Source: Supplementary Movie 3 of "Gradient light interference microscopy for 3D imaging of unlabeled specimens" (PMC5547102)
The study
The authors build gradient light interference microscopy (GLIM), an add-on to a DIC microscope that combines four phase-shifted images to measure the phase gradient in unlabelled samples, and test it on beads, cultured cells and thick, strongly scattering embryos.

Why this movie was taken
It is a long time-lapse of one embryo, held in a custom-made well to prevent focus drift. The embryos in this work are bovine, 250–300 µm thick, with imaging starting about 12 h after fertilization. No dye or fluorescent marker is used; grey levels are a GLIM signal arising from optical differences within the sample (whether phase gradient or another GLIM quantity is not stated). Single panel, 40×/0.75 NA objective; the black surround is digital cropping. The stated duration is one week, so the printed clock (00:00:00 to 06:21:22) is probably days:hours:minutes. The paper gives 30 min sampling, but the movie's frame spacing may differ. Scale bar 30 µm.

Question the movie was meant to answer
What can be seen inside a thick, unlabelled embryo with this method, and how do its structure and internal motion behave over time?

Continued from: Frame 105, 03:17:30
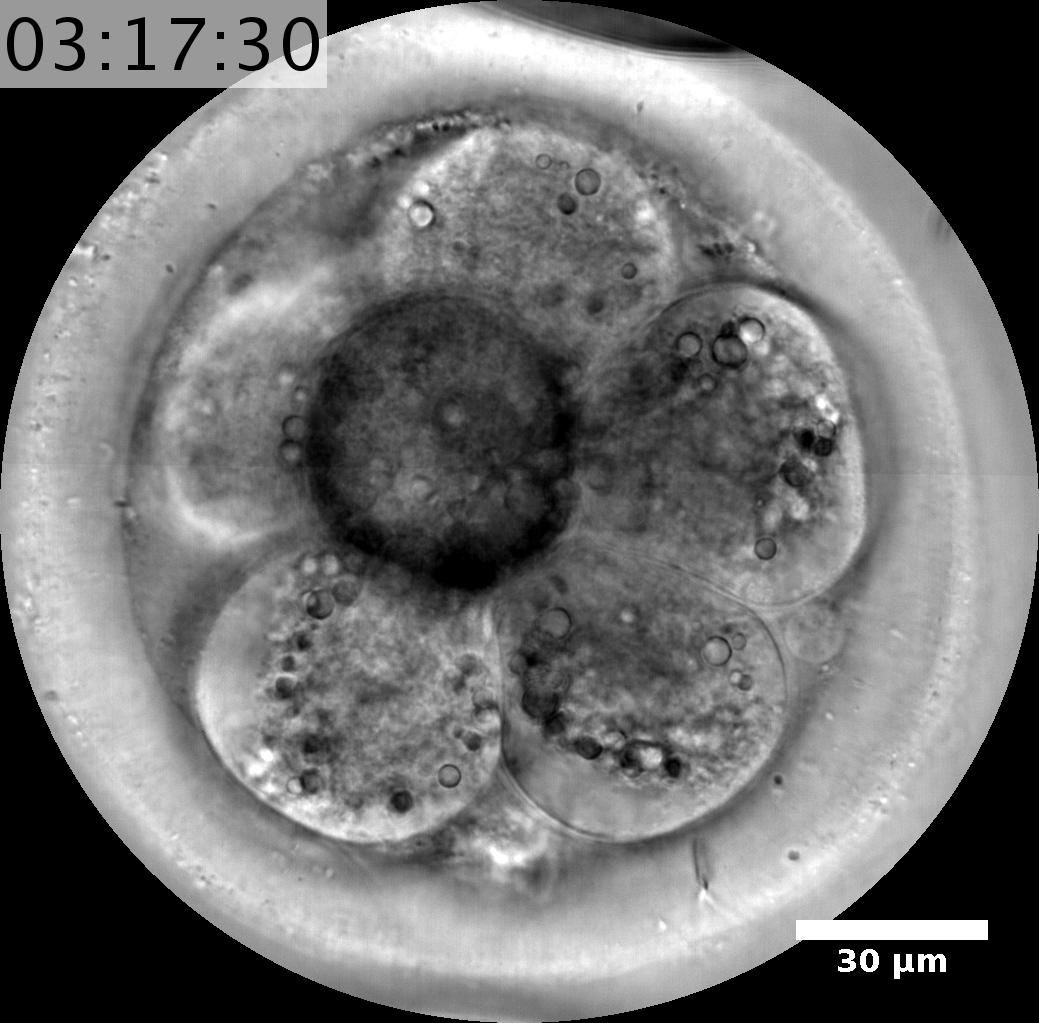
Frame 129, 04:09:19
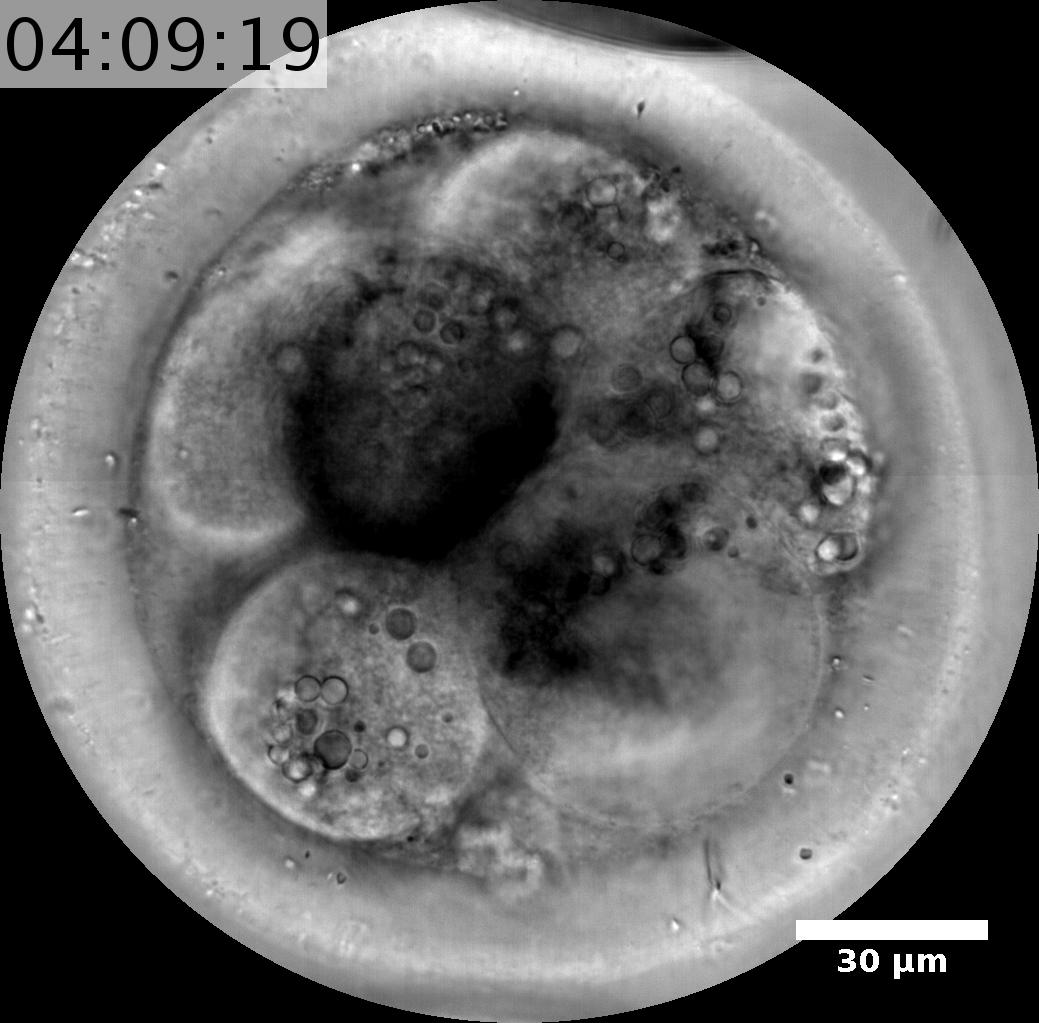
The embryo passes from arrest into degeneration: two blastomeres first lose their internal motion, then one of them swells and both lose their outlines within half an hour. In the lower-right and right cells, droplets that had kept changing place become nearly fixed from frame to frame between about 04:03:50 and 04:06:30, while the lower-left and top cells' droplets go on moving. A fall in ATP or a failing cytoskeleton could stop transport, though stiffening cytoplasm would look similar. Meanwhile the lower-right cell's organelles pack toward its inner side, leaving nearly half the cell clear by 04:07:04, and the right cell's largest droplets reach about 6 µm, probably by fusion.

Both cells still have sharp borders at 04:08:45. By 04:09:19 the lower-right cell has widened from about 45 to 53 µm and its smooth margin has become faint and granular, with dark material and droplets lining the inner edge of a broad, clear region. The right cell's outer edge turns ragged, and the two cells' shared border can no longer be traced.

Failing ion pumps letting in water, then membrane rupture, would explain this sequence. The slender body in the zona stays sharp, so a focus shift is unlikely. Cytoplasmic failure now seems a better explanation than preparation for division for the earlier clear zones. The lower-left cell remains intact: its clear crescent refills with granular cytoplasm and its droplets cluster, so the blastomeres are not deteriorating in step.

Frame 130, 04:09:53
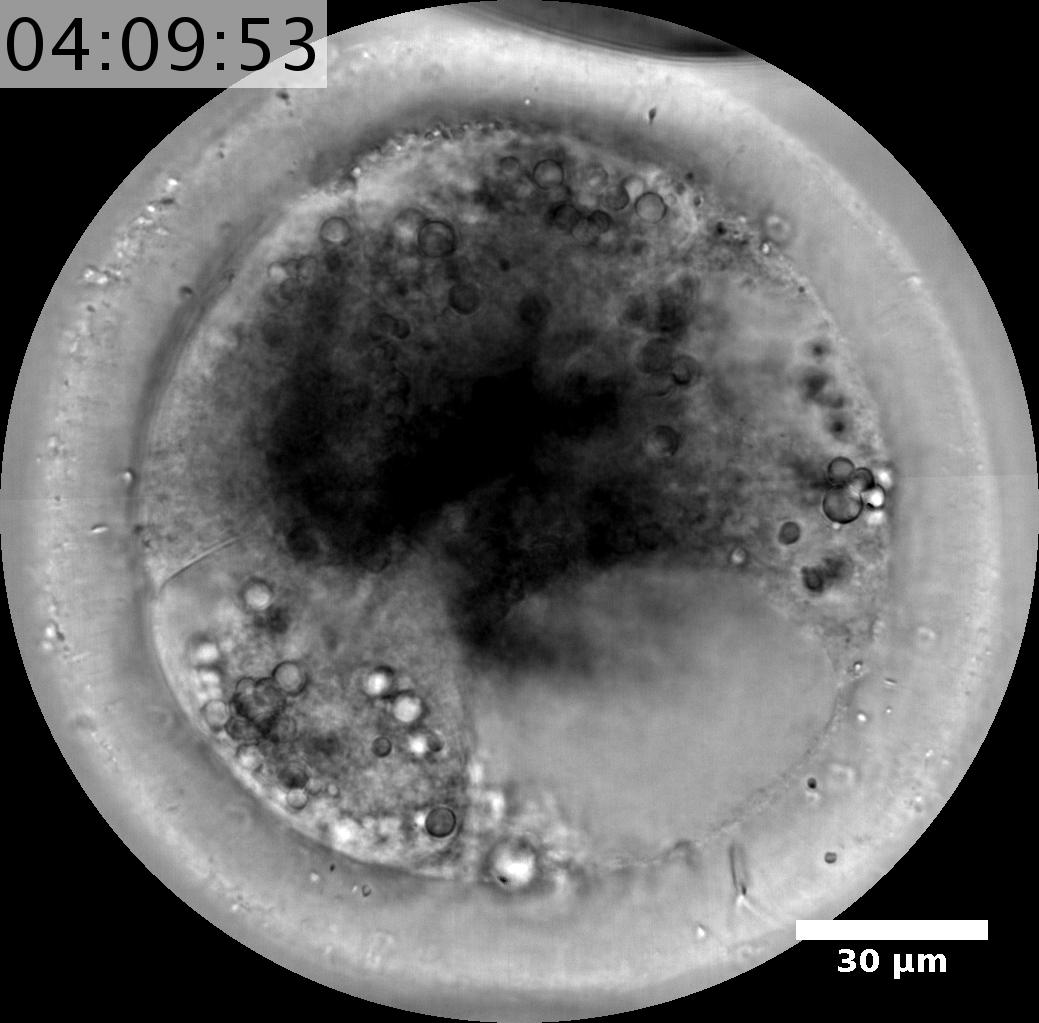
The lower-right cell's swelling reaches its neighbours: within about half an hour its clear region widens to about 59 µm, fills the space out to the zona, and crowds the other blastomeres against the coat. The perivitelline space almost disappears. The coat itself does not stretch measurably. Instead the whole zona shifts about 5 µm and turns by nearly two degrees over the last two frames, beginning as the two cells lost their outlines, so the embryo probably rolled slightly when its contents redistributed; an outside jolt is also possible.

Since the total space is fixed, water entering one cell could come at the expense of perivitelline fluid, and the neighbours need only be deformed rather than swollen. The lower-left cell fits this: its borders stay smooth while it is pressed into a wedge, its profile broadening from about 45 to 50 µm. A line still marks its contact with the left-flank cell. The left-flank, top, right and dark sixth cells otherwise cannot be told apart in this frame, and their droplets appear as one mass; crowding and scattering would hide surviving borders, so fusion or rupture of all of them cannot be concluded. Dark granular material of the lower-right cell is confined to its inner side.

Compaction would normally draw cells together, away from the zona, and a blastocoel needs a sealed epithelium, which is not seen. Failure of the lower-right and right cells, with their neighbours squeezed, remains the better explanation.

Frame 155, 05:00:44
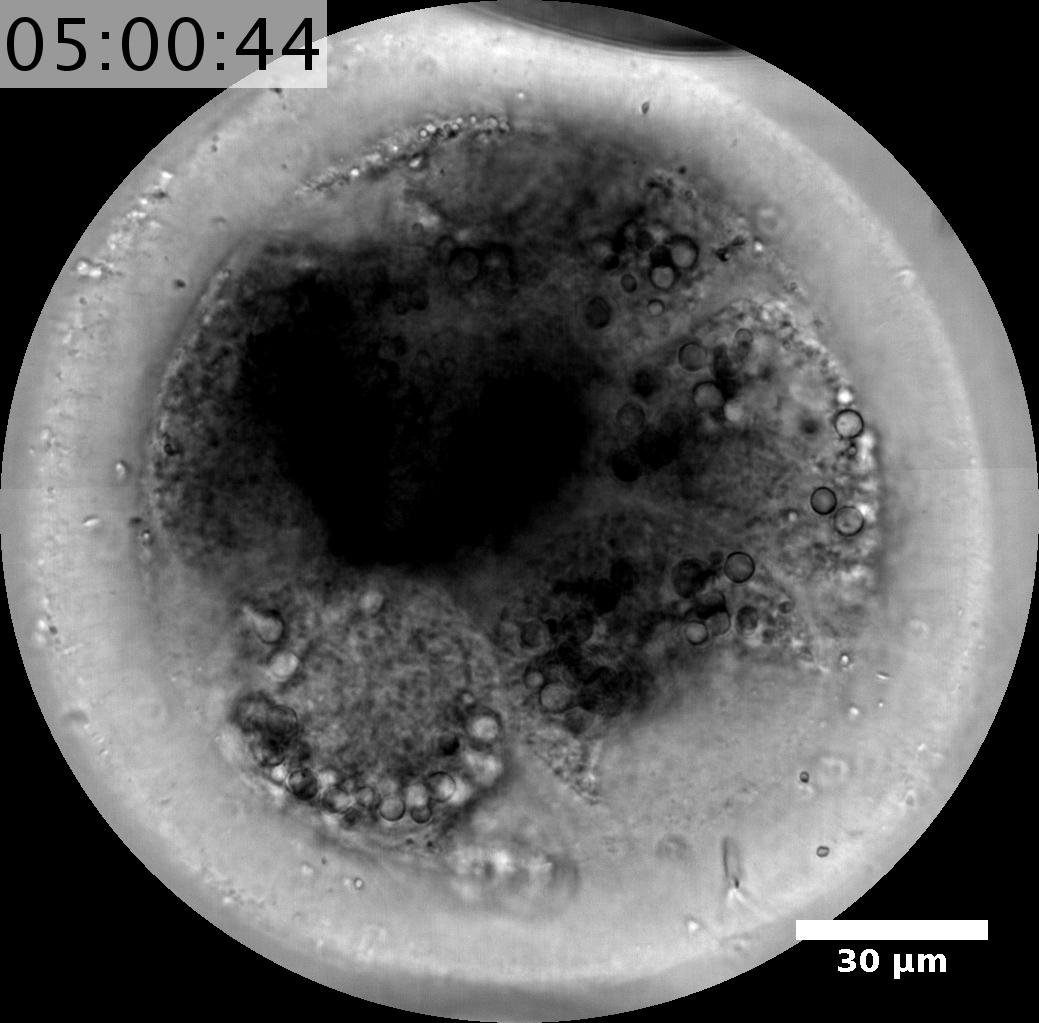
The blastomeres fail one by one, and each failure is abrupt. By 04:10:26 the left-flank, top and lower-left cells again have smooth, separate borders, and by 04:12:08 the lower-right cell's clear swelling has lost its outline. It probably burst, relieving the pressure that had squeezed its neighbours against the zona. The right cell's outer edge stays ragged, as expected if it had already failed.

The survivors then lose their rims in turn, each between two frames about half an hour apart: the left-flank cell between 16:04 and 16:38, the top cell between 21:21 and 21:55, and the lower-left cell between 21:55 and 22:29. Each interior becomes darker and coarser at the same step, while the lower-right remnant has become a jagged clump of granules and droplets. The lower-left cell shrinks from about 49 to 43 µm and its droplets crowd the lower edge. Loss of the membrane barrier with cytoplasmic coagulation would explain these sudden changes, though apoptosis can't be excluded.

Internal motion stops before the rims do. In the top and lower-left cells, droplets still shift between frames around 12:08 but are almost fixed by about 18:33, roughly three hours before the rims go. The right and lower-right cells showed the same order, so loss of active transport, perhaps from energy failure, probably comes before membrane failure here. Neither ATP nor membrane leakage is measured.

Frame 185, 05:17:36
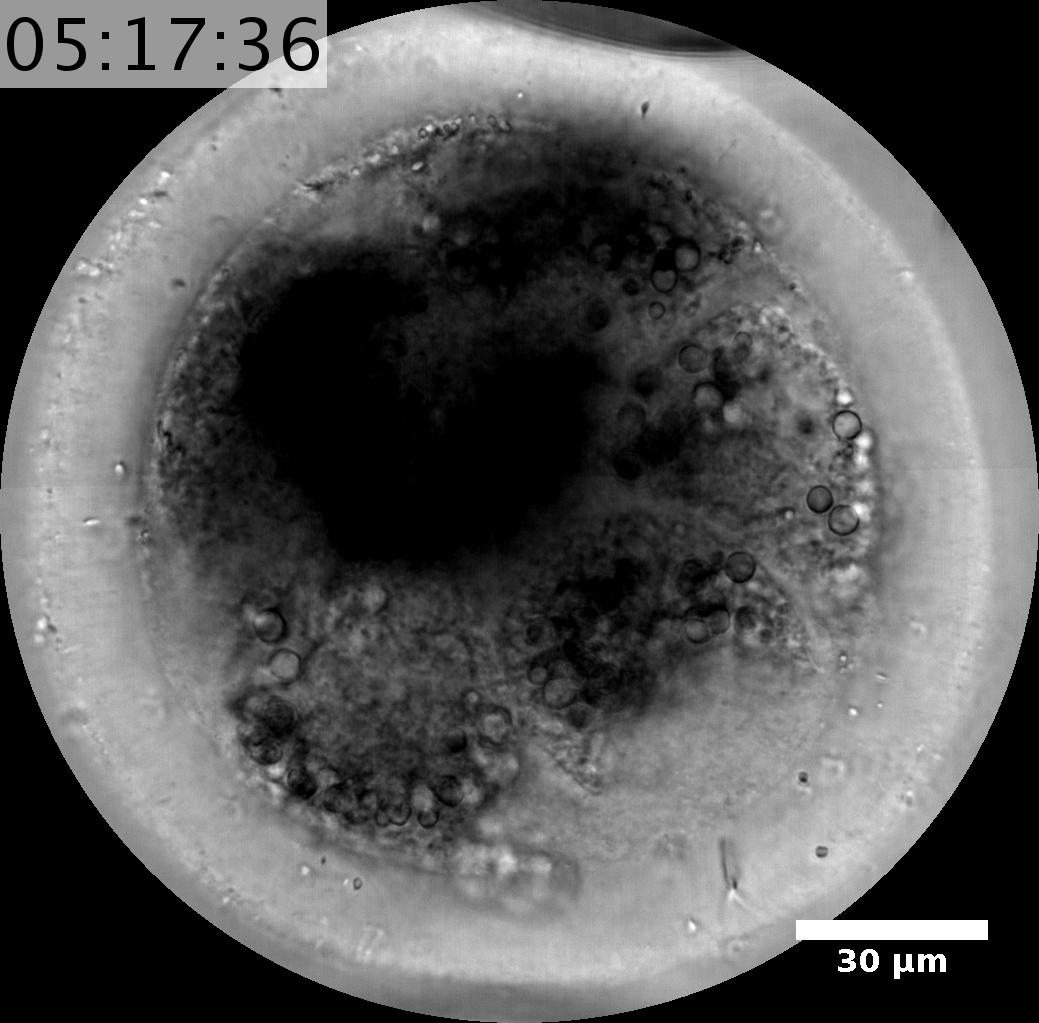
The embryo has become almost static, which fits cell death throughout the imaged plane. For 17 hours no blastomere divides, swells or re-forms a smooth rim. Individual droplets in the right cell, the lower-right remnant and the lower-left cell can now be matched across the whole interval, most shifting only about 1 µm or less. In the healthy-looking embryo, droplet patterns changed within 17–35 min, and they had already stilled in each cell before its rim failed, so this is the lasting form of that arrest. The droplets hardly wander even passively, suggesting that coagulated cytoplasm holds them in place. Ruptured membranes can no longer sustain osmotic swelling, which would explain the stable outlines.

What remains is slow change. The right cell's outer droplets move inward by about 0.7 µm while debris in the nearby zona hardly moves, as if the dead cytoplasm were shrinking. The lower-left cell's rounded inner border fades, mostly over the first six to nine hours, and its lower droplet row spreads slightly. The lower-left and top cells darken while the zona barely does, perhaps as their contents condense or settle, though a small focus drift could contribute. The droplets persist, as expected if lipid is no longer being burned, but metabolism isn't measured here.

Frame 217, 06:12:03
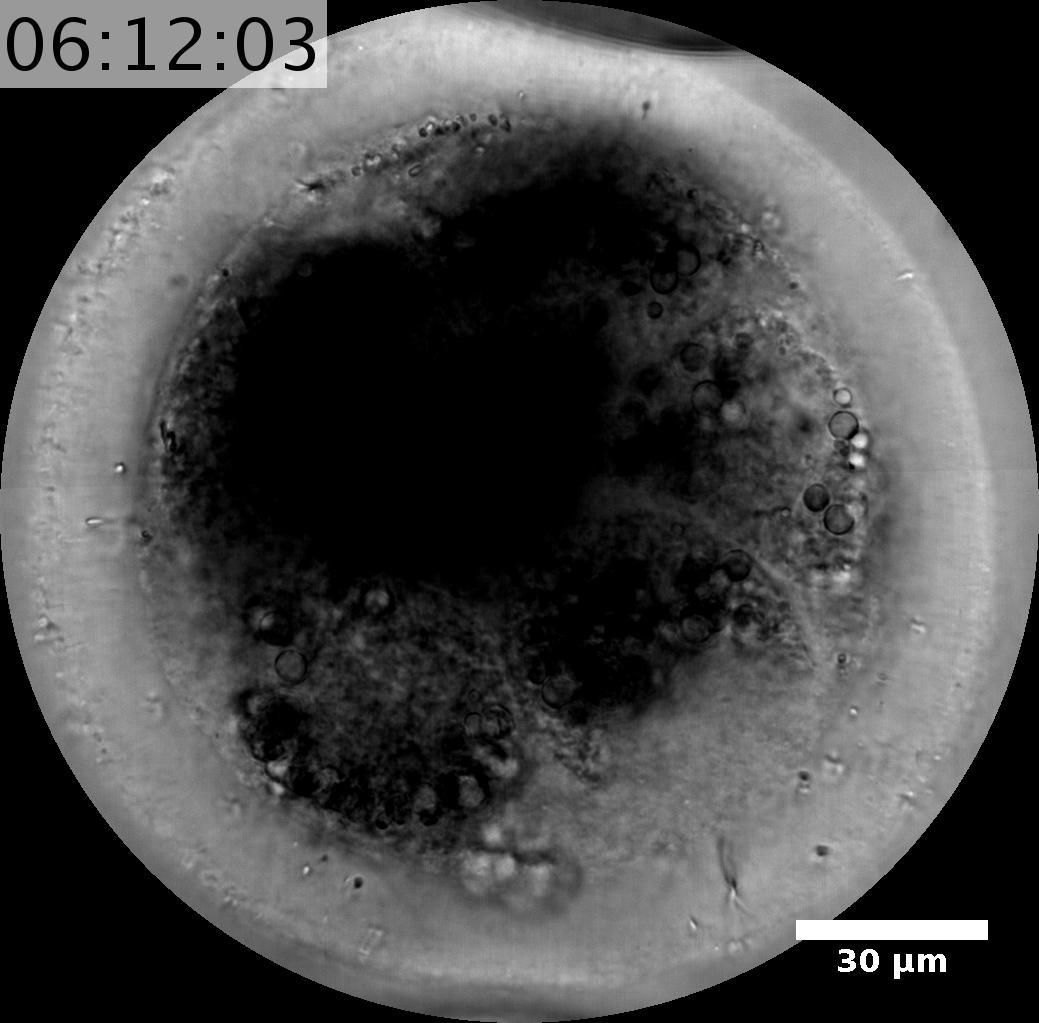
The dead embryo stays inert, with its remains drawing together very slightly. Over 18 hours no cell divides, swells or rebuilds a smooth rim, and the same droplets can still be matched in the right and lower-left cells. Those along the outer right edge move inward by about 0.7 µm, and those on the left side of the lower-left cell by about 0.5 µm, while nearby debris in the zona shifts by 0.2 µm or less and not inward with them. The right cell's rate, about 0.04 µm per hour, is the same as before. Slow shrinkage of coagulated cytoplasm could do this; motor-driven transport would move droplets farther and less uniformly.

The remains also look darker, most visibly in the paler wedge between the top and sixth cells, the lower-right remnant and the lower-left droplet row. But the zona, which contains no cells, dims along with them, in places by as much or more, so this is a change in illumination, focus or display across the field and says nothing about the dead cells themselves. The cleft fragment persists, and the zona remains intact around the remains.

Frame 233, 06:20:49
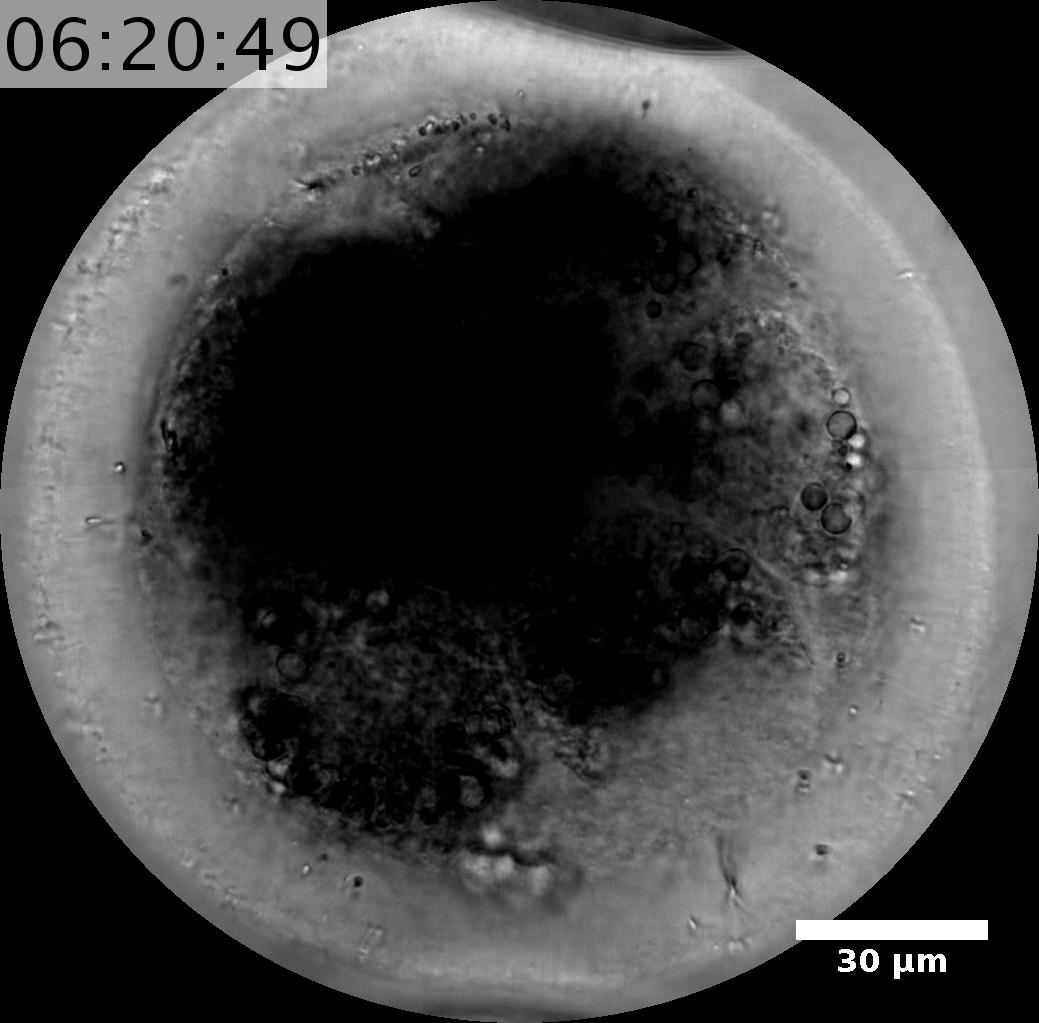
The dead embryo remains inert for these last nine hours: no blastomere divides, swells or regains a smooth rim, and the same droplets stay identifiable in the right and lower-left cells. The right cell's outer droplets move inward by about 0.4 µm, while the slender body and debris in the zona shift by about 0.1 µm. This continues the slow drawing-in at the same rate of about 0.04–0.05 µm per hour and fits passive settling or shrinkage of coagulated cytoplasm.

The remains dim a little further, and several droplet outlines fade in the lower-left cell and lower-right remnant. The cell-free zona dims with them, so this is not evidence of condensation. Droplets still persist, so the lipid store has not visibly broken down.

Over the week, then, the embryo cleaved visibly twice, stalled and degenerated without forming a recognizable morula or blastocyst. The abnormal first cleavage may have contributed: fewer bovine zygotes that divide directly into three or more cells reach the blastocyst stage, though about a fifth still did in one study (PMC10036495). Culture or imaging stress can't be excluded.

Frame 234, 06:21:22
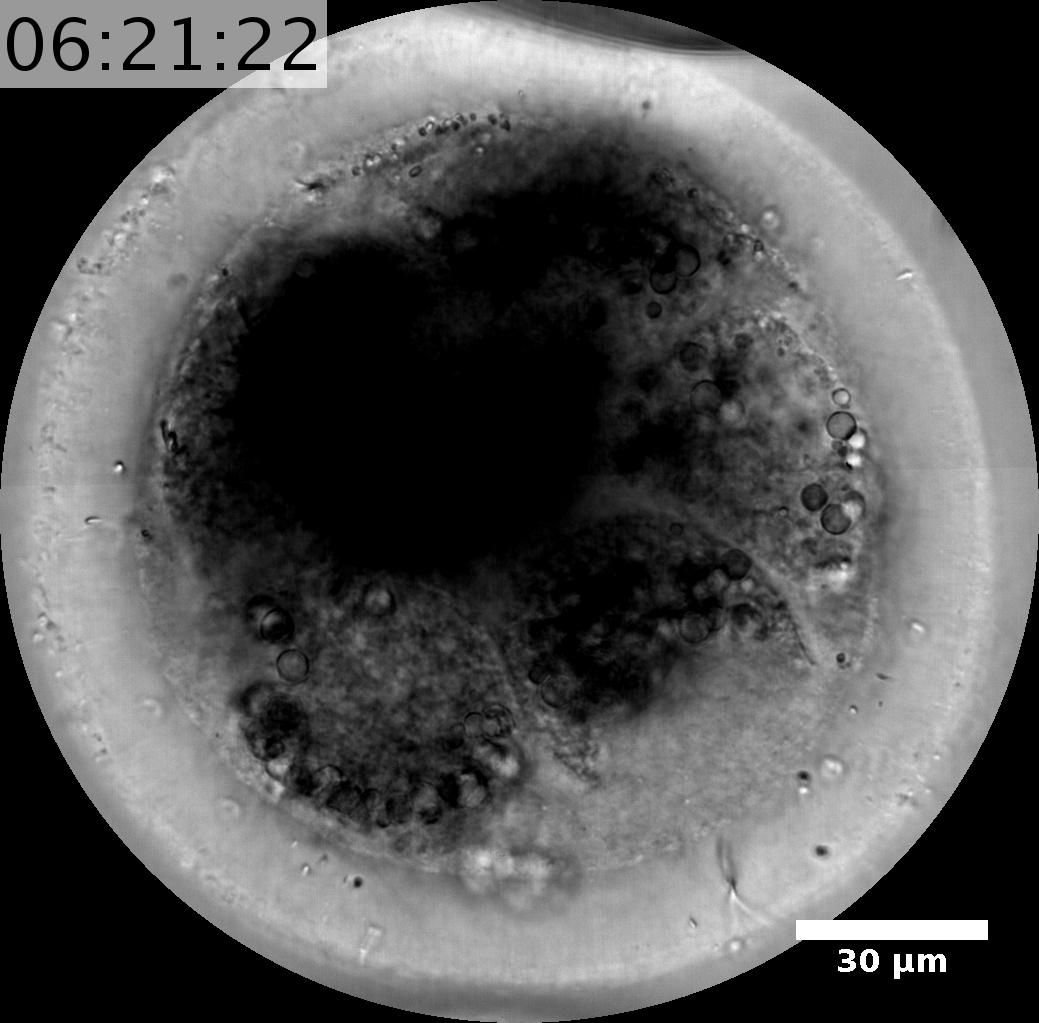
The dead embryo has not revived in these 33 minutes; the focal plane has most likely shifted, showing that its remains are better preserved than they seemed. Droplets in the lower-left cell regain round, sharp outlines at nearly the same positions, and the right cell's outer droplets stay put. Zona debris changes sharpness and the cell-free zona brightens at the same time, which clearing of dead cytoplasm would not explain.

The lower-left cell shows a smooth inner border again, and the thin curved line between the right cell and the lower-right remnant stands out more clearly. These are probably persisting plasma membrane or coagulated cortex, so boundaries can outlast the loss of cell function; whether they are still sealed cannot be told.

The fading of the lower-left border and droplets was therefore probably at least partly focus drift rather than decay. The slow inward movement of the right cell's droplets is not undone by the shift, which supports real shrinkage of the remains. The intact droplets strengthen the view that stored lipid survived the embryo's death.

